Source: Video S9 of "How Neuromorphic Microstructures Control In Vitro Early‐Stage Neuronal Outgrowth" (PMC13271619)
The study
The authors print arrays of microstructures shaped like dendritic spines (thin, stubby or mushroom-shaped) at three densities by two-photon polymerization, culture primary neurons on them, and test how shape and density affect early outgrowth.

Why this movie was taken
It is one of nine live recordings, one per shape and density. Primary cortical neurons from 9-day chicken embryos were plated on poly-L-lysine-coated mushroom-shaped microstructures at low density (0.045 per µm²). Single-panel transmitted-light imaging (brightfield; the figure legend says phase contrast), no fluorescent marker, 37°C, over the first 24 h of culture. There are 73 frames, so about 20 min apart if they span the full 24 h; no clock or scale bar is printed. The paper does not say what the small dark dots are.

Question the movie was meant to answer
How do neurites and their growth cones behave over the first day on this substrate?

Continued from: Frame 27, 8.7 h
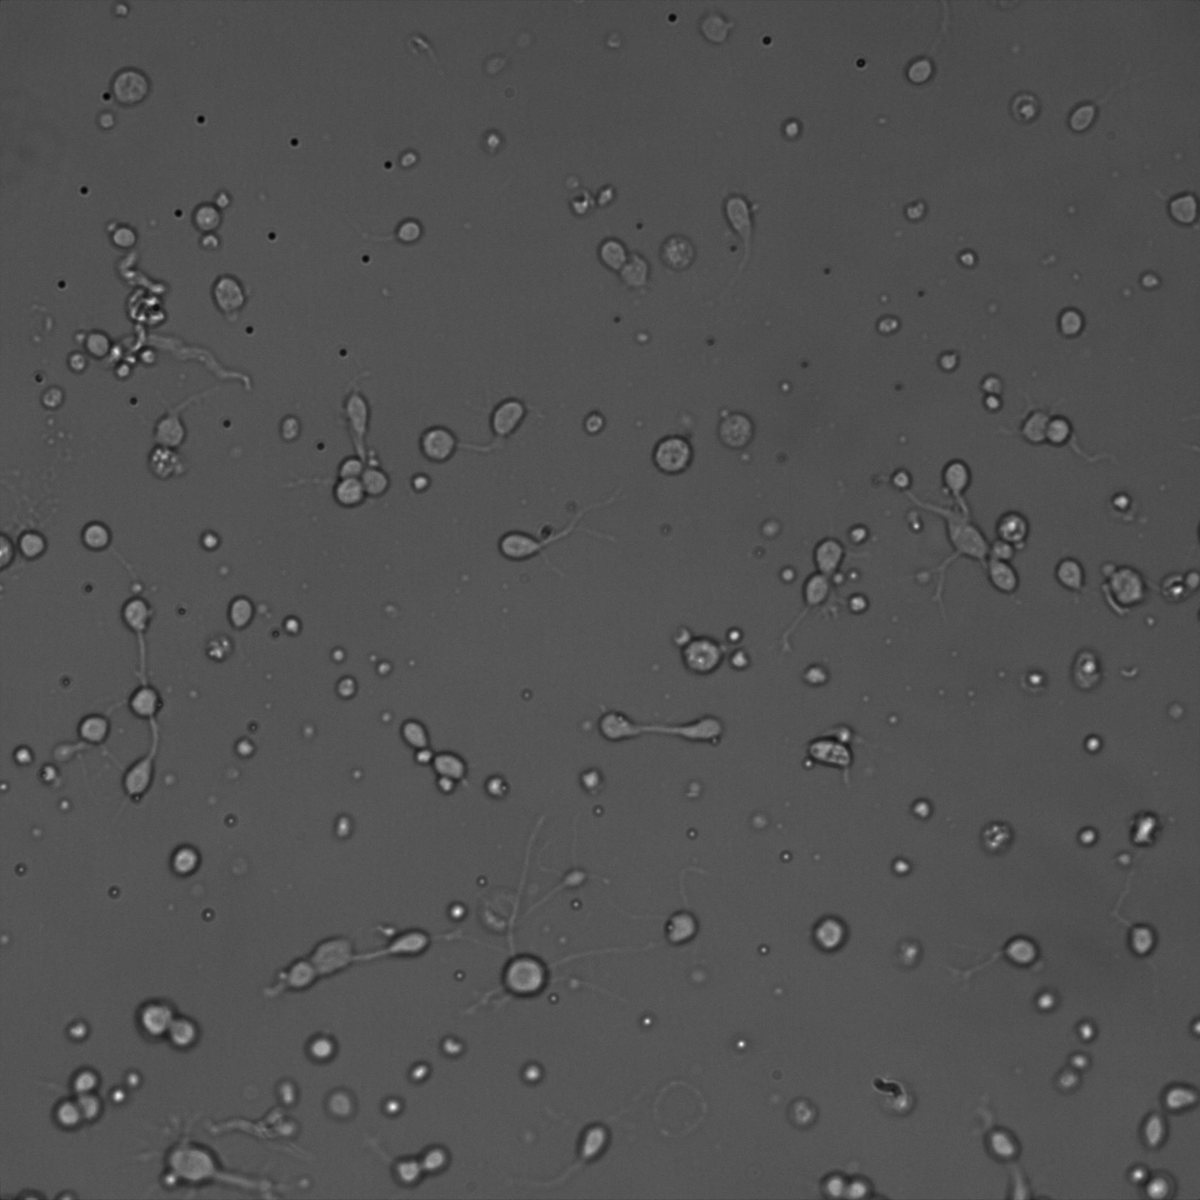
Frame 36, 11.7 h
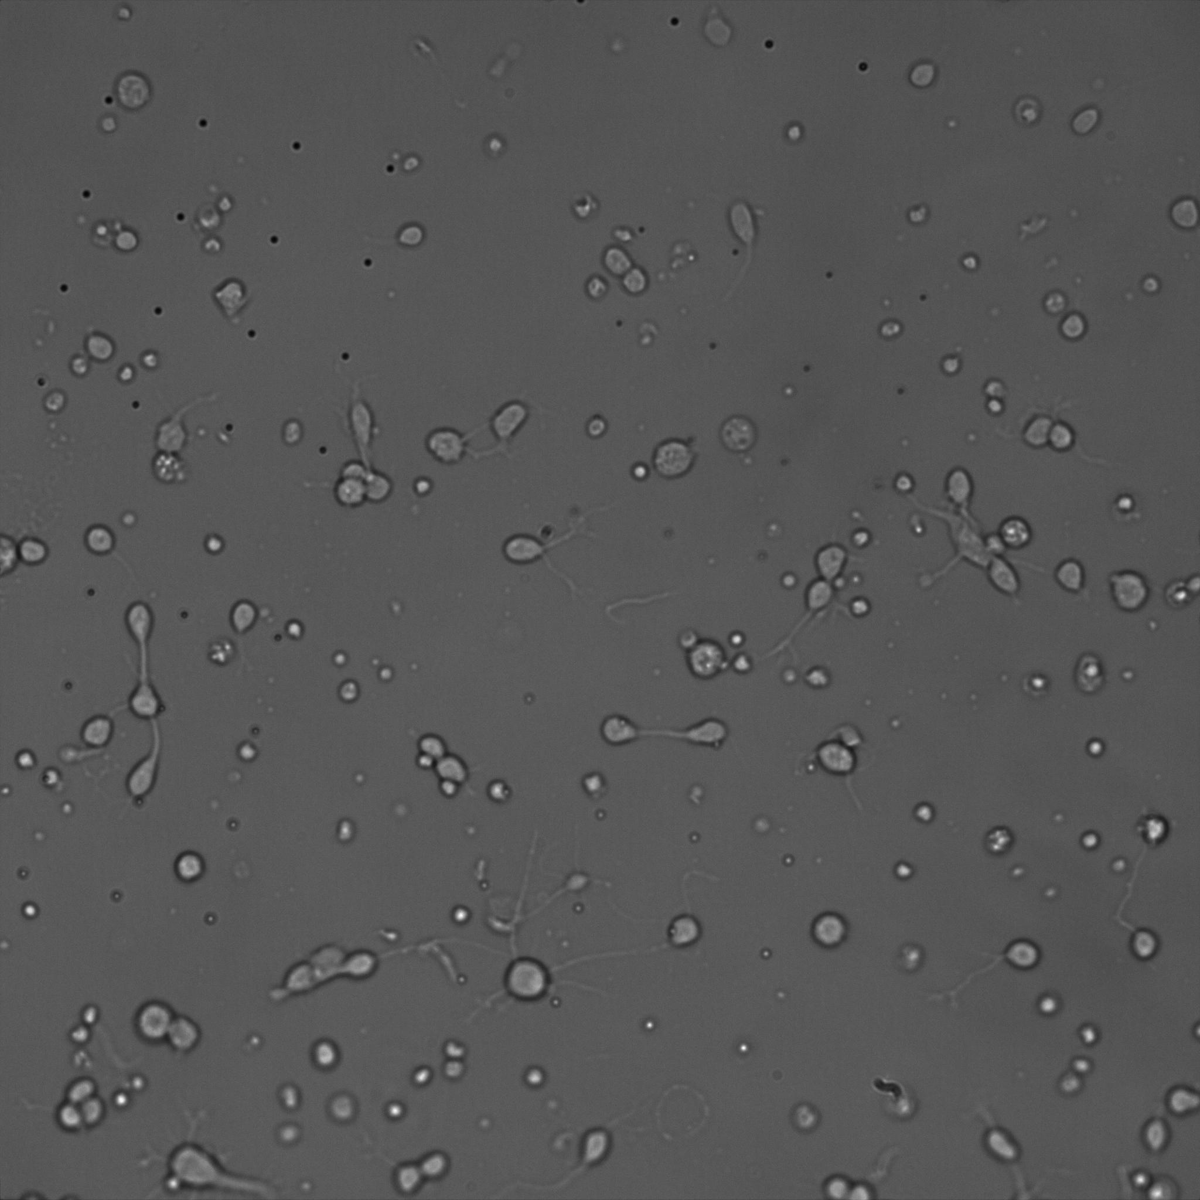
The neurons continue to connect and compact, partly in abrupt steps. In the chain left of the multipolar neuron, the right-hand soma is drawn toward its two partners in two jumps of about half a soma width, at 10.3-10.7 h and 11.3-11.7 h. A thin strand remains where it had been, suggesting that actomyosin tension released the soma's adhesion bit by bit while the outer process stayed anchored. In the cluster left of the middle pair, the upper soma similarly closes in, cutting the spacing by about a third between 10.3 and 11.3 h. The bottom pair, already in contact, and the middle pair hold their distances.

Growth is selective: the teardrop-shaped neuron lengthens its lower branch, and the right-hand cluster sends a fine process toward its neighbour. At lower right, the neurite stays attached to the granular, probably dying body, so contact need not mean a viable partner. Two top-right somata lose visible processes, probably by retraction, though poorer contrast there could hide fine tips.

The bottom-left soma has fewer spikes but keeps its thick process, consistent with early polarization. One granular cell fragments. No dot-guided turning is resolved.

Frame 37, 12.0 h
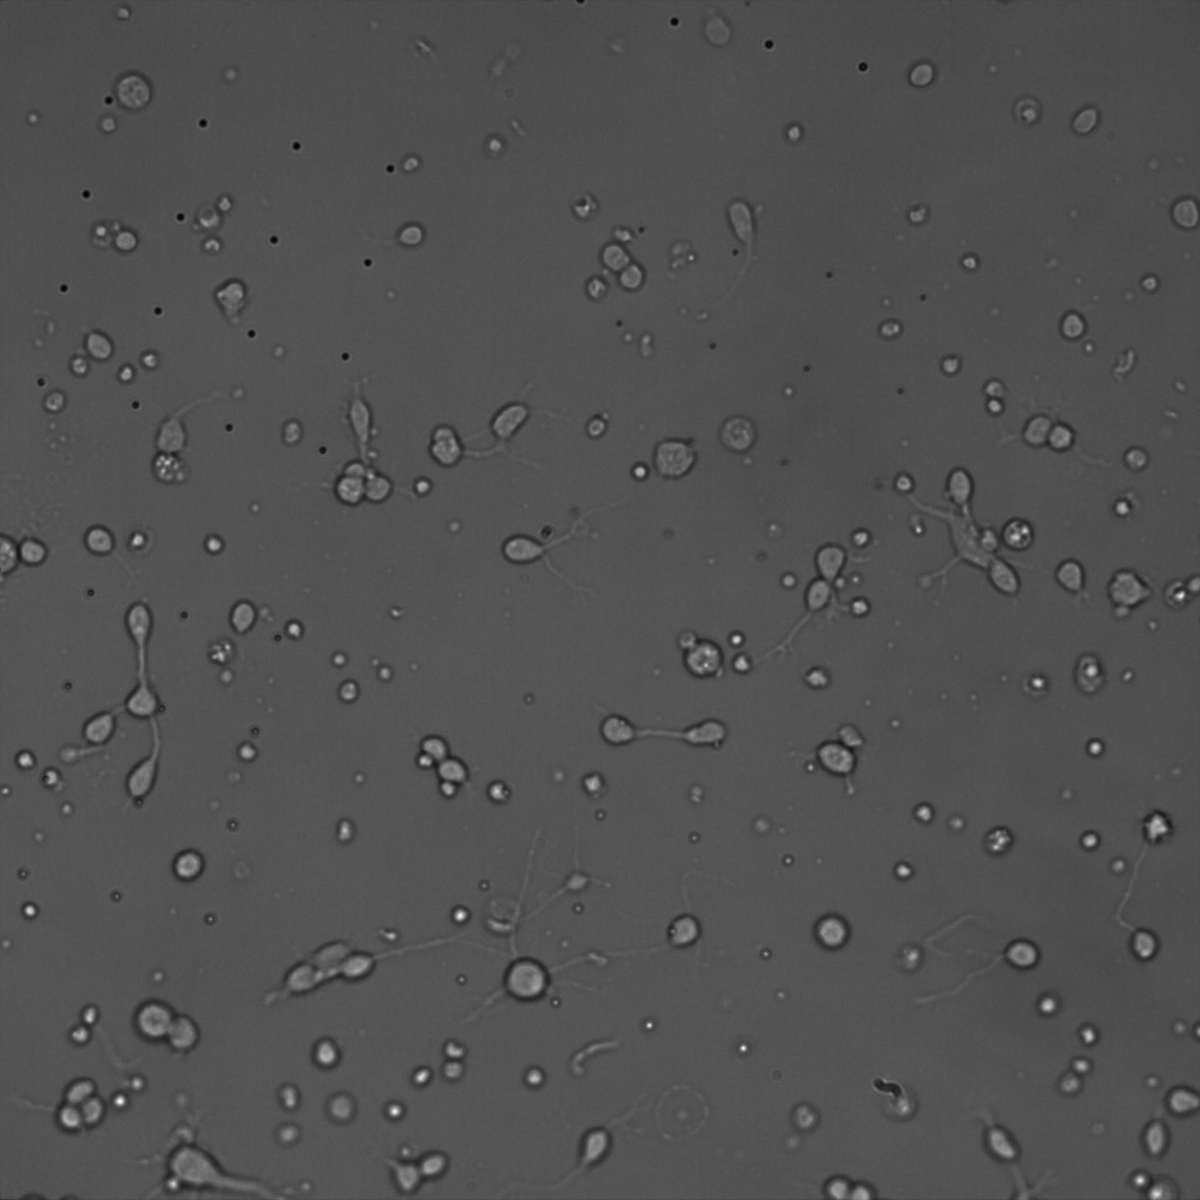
The neurons are mainly adjusting tension and branch length, with little new connection. At left, the round neighbour of the chain becomes pointed toward the middle soma along the strand between them, consistent with that contact starting to bear load. The strand left by the compacted chain beside the multipolar neuron stays straight, supporting an anchored, taut process.

Growth and loss remain local. Right of the middle pair, one soma's lower process shortens by about half and ends in a small knob, typical of a retracting tip. The right-hand cluster's lower-left arm gains a side branch, while its rightward process fades. The left cell of the small bottom pair turns angular and sprouts. A smooth, round cell at far right becomes lobed, probably blebbing or beginning to spread.

The curved strand below the teardrop-shaped neuron vanishes and unattached strands appear elsewhere, probably drifting fragments rather than outgrowth. No dot-guided turning is evident.

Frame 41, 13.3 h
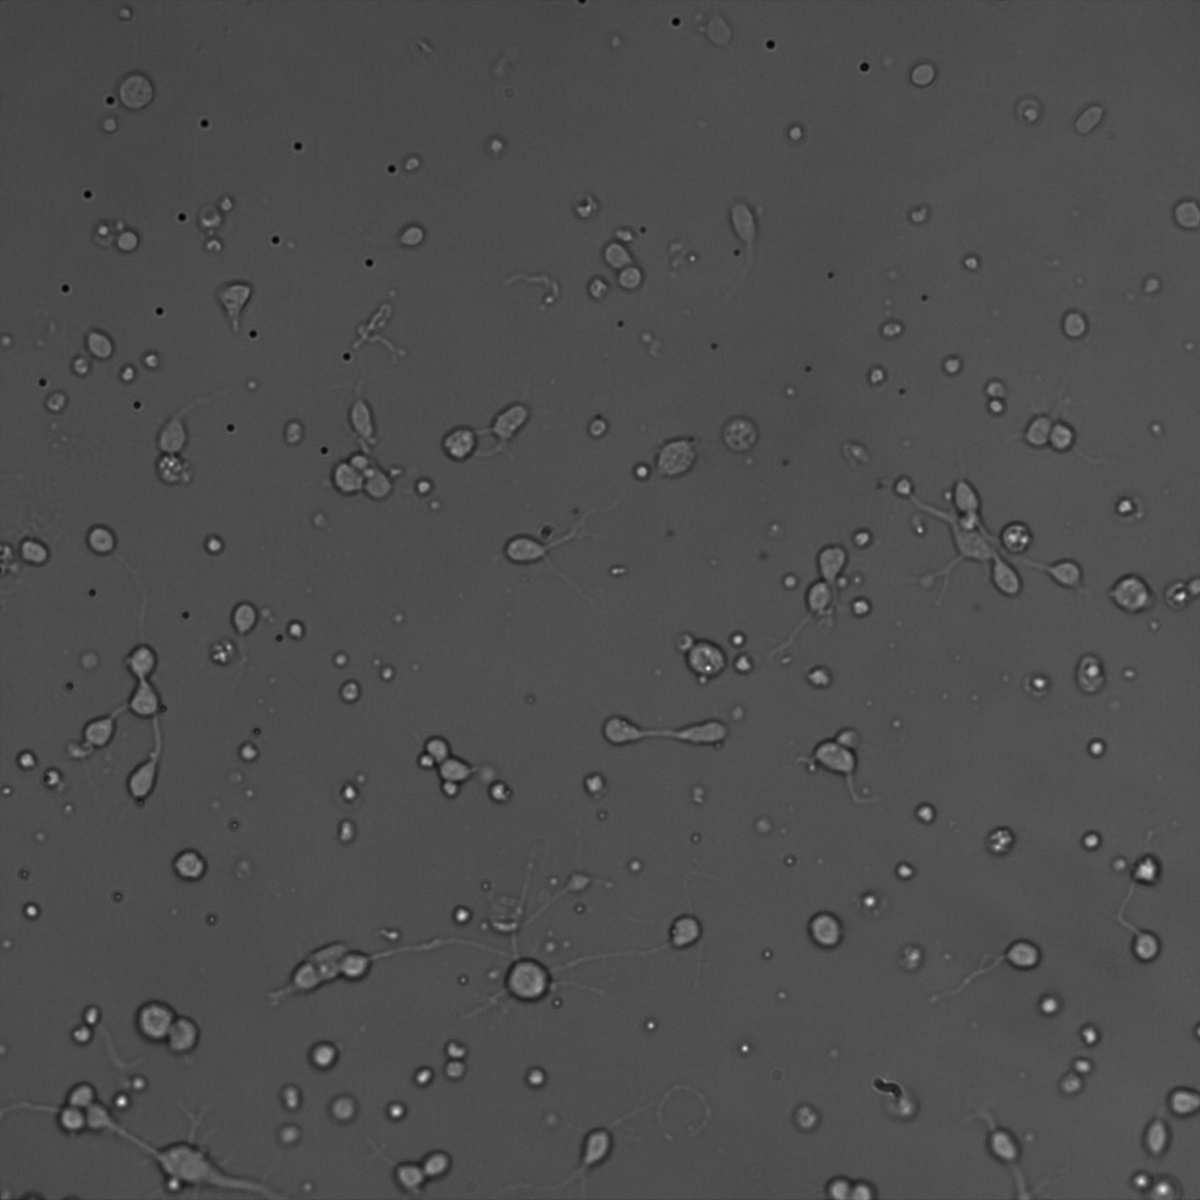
The neurons are tightening their contacts into denser chains, with both new and recovered links. In the left-hand chain, the top soma creeps toward the middle one, then jumps most of the remaining gap after 13.0 h; a fine strand still reaches the round neighbour. This again suggests contraction overcoming adhesion. The middle pair's outer ends stay put, but by 13.3 h its right soma stretches inward along the bridge, so the gap narrows by a change of shape.

The right-hand cluster's faded rightward process recovers and reaches its neighbour, which by 13.3 h is pulled into a taper facing it, consistent with a load-bearing contact. At bottom left, the large soma joins the nearby cluster by 13.0 h through a thick bridge, perhaps following an unseen thin contact.

At lower right, the granular body moves toward its attached neuron between 12.3 and 13.0 h, so the neurite probably pulls on it. The knobbed process right of the middle pair regrows and bends, so its retraction was temporary.

The far-right lobed cell rounds and roughens again, favouring blebbing over spreading. No dot-guided turning is resolved.

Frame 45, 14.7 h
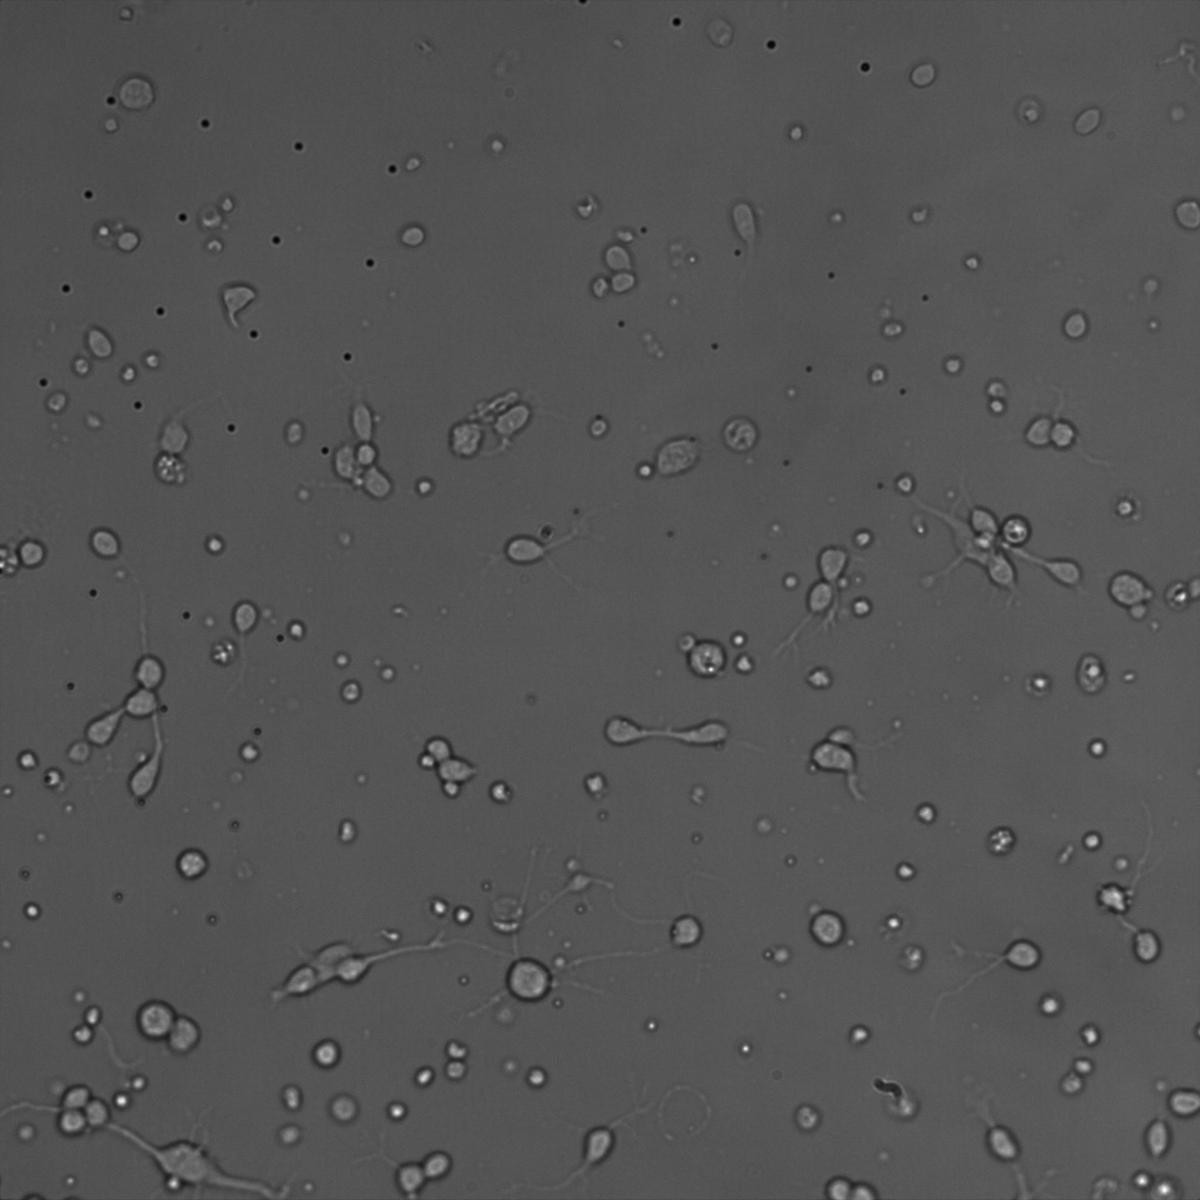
The neurons are still pulling on their contacts while finer links are made, lost or redirected. At lower right, the granular body keeps moving toward its attached neuron, whose soma barely shifts as the neurite between them shortens. This strengthens the case for traction; a long thin strand trails beyond the body, though whose process it is remains unclear. The right-hand cluster's upper soma is drawn toward the centre mostly after 14.0 h, while its link to the neighbour stays thick.

Thin contacts vary in durability. A fine strand seems to span from the middle pair to the soma at its right at 14.0–14.3 h, but only a short piece remains by 14.7 h, suggesting failed stabilization. The multipolar neuron's right arm still reaches its neighbour, whose own fine process now arcs toward the small tapered cell. The teardrop-shaped neuron, which so far grew from one pole, puts out a short process at the opposite pole, so a quiet side can still initiate outgrowth.

The chain left of the multipolar neuron partly relaxes as its somata spread, so compaction can reverse. The tangled mass between the upper pair drifted there. No dot-guided turning is resolved.

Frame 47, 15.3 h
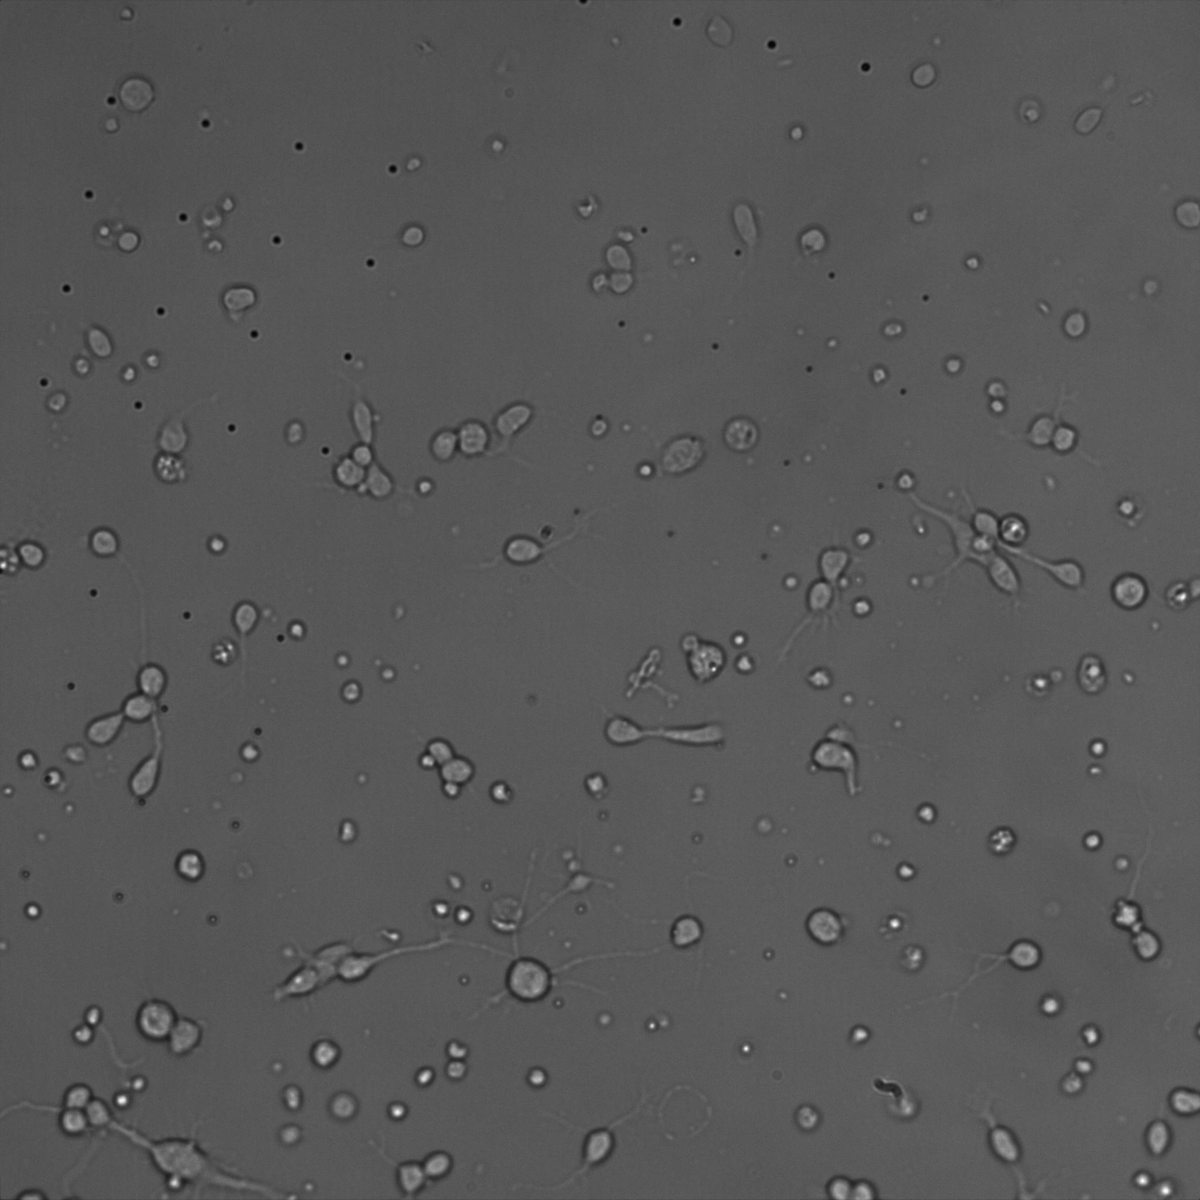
The neurons are withdrawing more processes than they add, while one contact completes its shortening. At lower right, the granular body is almost against its attached neuron by 15.0 h and touching it by 15.3 h. The neuron hardly moves and the strand trailing beyond the body stays straight, which fits traction on a still-anchored tether.

Elsewhere, unsupported processes fail. The triangular upper-left cell still has its tail at 15.0 h, then draws it in to a stub. The pointed cell in the cluster left of the middle pair rounds up, and the middle pair's right cell narrows as its outward process disappears. Actomyosin contraction probably outweighs adhesion in these processes. The multipolar neuron's right arm fades near its neighbour, while the strand from that neighbour to the tapered cell thins but can still be followed. The hooked cell's process lengthens by 15.0 h, then shortens. The teardrop-shaped neuron goes against the trend, slowly extending its new process at the opposite pole.

A cell appears beside the upper pair without shrinking its neighbour, and another appears alone, favouring late settling over division. No dot-guided turning is resolved.

